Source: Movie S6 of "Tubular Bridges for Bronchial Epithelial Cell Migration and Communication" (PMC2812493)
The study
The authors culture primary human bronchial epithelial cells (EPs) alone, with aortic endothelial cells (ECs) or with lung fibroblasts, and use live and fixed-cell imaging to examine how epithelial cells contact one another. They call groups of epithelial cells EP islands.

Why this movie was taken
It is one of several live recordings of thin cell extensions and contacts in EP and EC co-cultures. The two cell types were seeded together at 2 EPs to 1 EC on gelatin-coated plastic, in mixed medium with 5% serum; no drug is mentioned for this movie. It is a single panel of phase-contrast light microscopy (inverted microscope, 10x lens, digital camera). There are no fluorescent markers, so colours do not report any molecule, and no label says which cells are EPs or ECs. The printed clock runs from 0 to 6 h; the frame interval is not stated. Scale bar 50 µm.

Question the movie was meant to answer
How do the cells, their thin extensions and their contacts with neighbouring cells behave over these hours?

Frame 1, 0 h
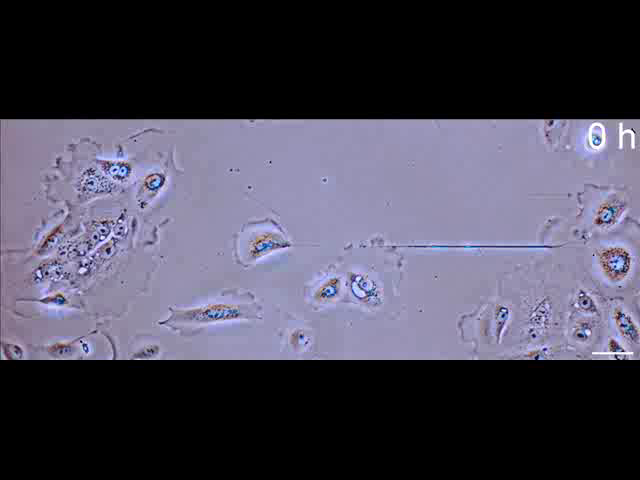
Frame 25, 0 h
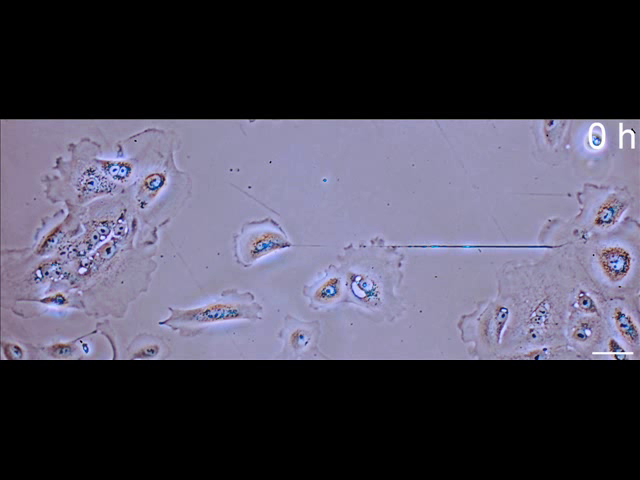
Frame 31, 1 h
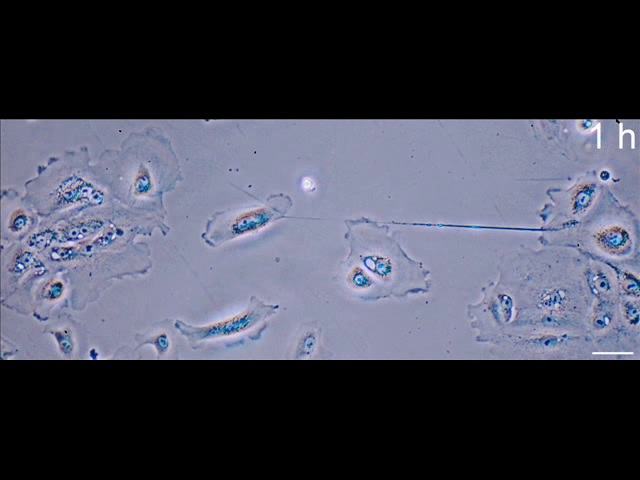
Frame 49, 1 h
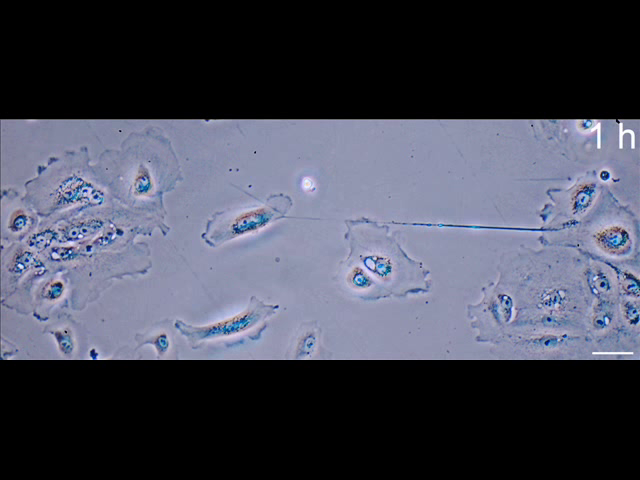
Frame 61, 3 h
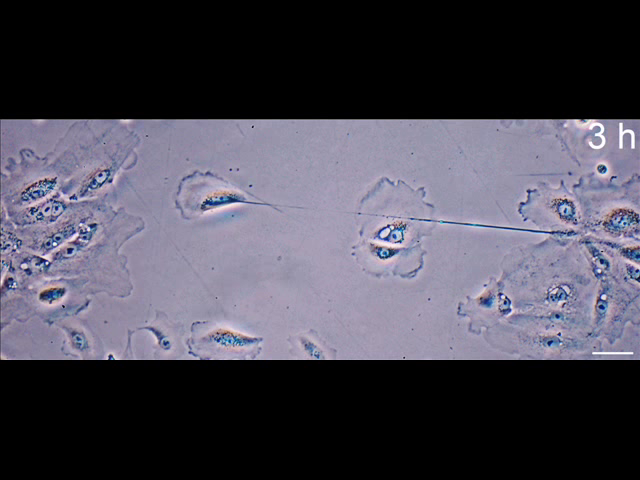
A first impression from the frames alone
Hourly views seem rotated relative to each other, which weakens the 'tether tilts as one line' evidence. Seen in the close-ups: a faint line ending in a dot keeps its sideways position but sits at a different height at each hour. It rises by roughly 20 µm from 0 to 1 h, drops at 5 h and rises again at 6 h. The paired dots and oblique mark near the lone cell stay nearly fixed, and cells of the opposite group share part of the shift. Inference: the dish was viewed at slightly different angles, by about 2 to 4 degrees, pivoting near those fixed marks. If so, much of the 1 h sweep and most of the joint tilting from 4 to 6 h could be dish rotation. Rotation would tilt two separate pieces together as well, so the earlier notes lean too hard on it. Relative to the dish, the tether may have turned more between 0 and 3 h than reported, then hardly at all. Bends within one view, such as the 4 h bend, are unaffected.

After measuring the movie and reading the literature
Hourly pictures of the dish are mutually rotated
The six pictures making up this movie were stacked with the dish turned by up to about 4 degrees between them, so part of the apparent swing of a long cell thread is a viewing artefact, although the migrating cell's end really did move.

A lone cell moves leftwards while a long thin tether leads back to a cell group on the right. The first reader suspected that the hourly pictures are turned relative to each other, making part of the tether's swing false. That is correct for three of the five pictures compared with the 3 h picture.

The movie is six stills, each held for 30 frames. Small specks on bare dish were used for registration. The 0, 1 and 5 h pictures are rotated by 3.6, 0.9 and 1.7 degrees; 4 and 6 h by at most 0.24. Scrambled specks never match nearly as well, and there is no appreciable stretch or shear. Specks in one half of the field predict the other half to about half a pixel; sideways shift alone misses by 4 to 16 pixels at 0, 1 and 5 h. The faint line with the dot, left out of the fit, then stays put, apart from a 1.8 pixel misfit at 5 h and an odd angle at 6 h, when cells overlie it. It is a dish mark. The rotation centre lies on the paired dots, suggesting alignment by sliding. Whether handling or editing caused the rotation is untested.

For the one tether, the right-hand part turned about 9 degrees between 0 and 3 h, not 5.5, and afterwards varied within 1.4 degrees. In the first hour the upward sweep near the right-hand group is mostly rotation (17 pixels raw, 2.4 real), but near the lone cell it is mostly real (28 raw, 25 real). A first idea that the tether swings about a fixed attachment did not hold: it fits 0 to 1 h only, and later the whole line shifts sideways.

The joint tilt from 4 to 5 h does not survive: in dish coordinates the left piece turns +0.6 and the right -0.9 degrees. It is not evidence of a single line. A test that rotation cannot affect remains: in three of three pictures (4, 5, 6 h) left and middle pieces line up across a 50 to 60 pixel gap to about 0.15 pixel. That supports one straight line there, not an unbroken membrane; the right part is bent at 4 h.

Among five other movies, S5 is well aligned, S1 may rotate by up to 2 degrees, and S2 to S4 are mostly not testable. The passages read do not mention rotation, figures 1-6, S2, S8, S9 and S11 do not show this field, and the paper's claim does not rest on angle. False motion from repositioning is known. This is a sound correction, not new biology.

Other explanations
1. The dotted line is a moving cell fibre. Against: excluded marks superimpose within 0.5 px at 0, 1, 3, 4, 6 h, and specks across the field agree. For: 1.8 px misfit at 5 h and odd angle at 6 h, where cells overlie the line. About 1%.
2. Translation or stage drift only. Against: split-half misses of 4-16 px at 0, 1, 5 h against 0.3-0.6 px with rotation. Under 1% there; adequate for 4 and 6 h.
3. Zoom, shear or perspective. Against: scale and affine tests. Under 1%.
4. Rotation made in editing rather than in handling. For: in some published stills bridges lie nearly horizontal, and the tether is level at 0 h here; against: Figure S8 leaves its bridge oblique. About 30%; same effect on measurements.
5. All tether motion is artefact. Against: after registration it still turns 9.2 deg and at x=300 rises 34 px from 0 to 3 h. Under 1%.

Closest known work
PMC11355451 (opened in passages): false motion in time-lapse series from relocating the stage, corrected by registration. Same kind of problem; it treats sideways shifts only and explicitly does not consider rotation. Nearest known.
PMC5449445 (title and abstract opening only): registration of irregular shifts in bacterial time lapses.
PMC12945560 (searched for rotation and alignment, no match).
PMC2812493 (source, passages): reports the tethered cell moving away and connecting; not the rotation.
PMC5862898 (opened in passages): 4T1 cells whose departure from a cluster is restrained by thin tethers; similar biology, different cells, no dish-frame angle seen.
Left as new: only the correction values for this movie.

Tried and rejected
Zero-rotation registration (fails at 0, 1, 5 h), mirrored and scrambled specks as nulls, split halves, free scale, affine. Withdrawn: a fixed pivot at the right-hand attachment, which holds only from 0 to 1 h. Withdrawn: the middle piece at 3 h, whose trace is unstable (-12.7 to 1.5 deg when the window varies); the short left piece at 3 h is not used either. Bends exist within single pictures: middle and right parts differ by about 1.4 deg at 1 h and at 4 h, so the tether is not straight at every hour.
Also tested: whether losing the joint-tilt argument loses the 'one line' case. Within single pictures, left and middle pieces meet across a 50-60 px gap within 0.15 px (range -0.3 to 0.2) in 3 of 3 pictures (4, 5, 6 h). The same test detects the 4 h bend further right (3.0 px offset). Rotation cannot affect this. It shows alignment, not membrane continuity.
Adjacent-picture fits in S2-S4 with 2-9 specks near their nulls were not counted.

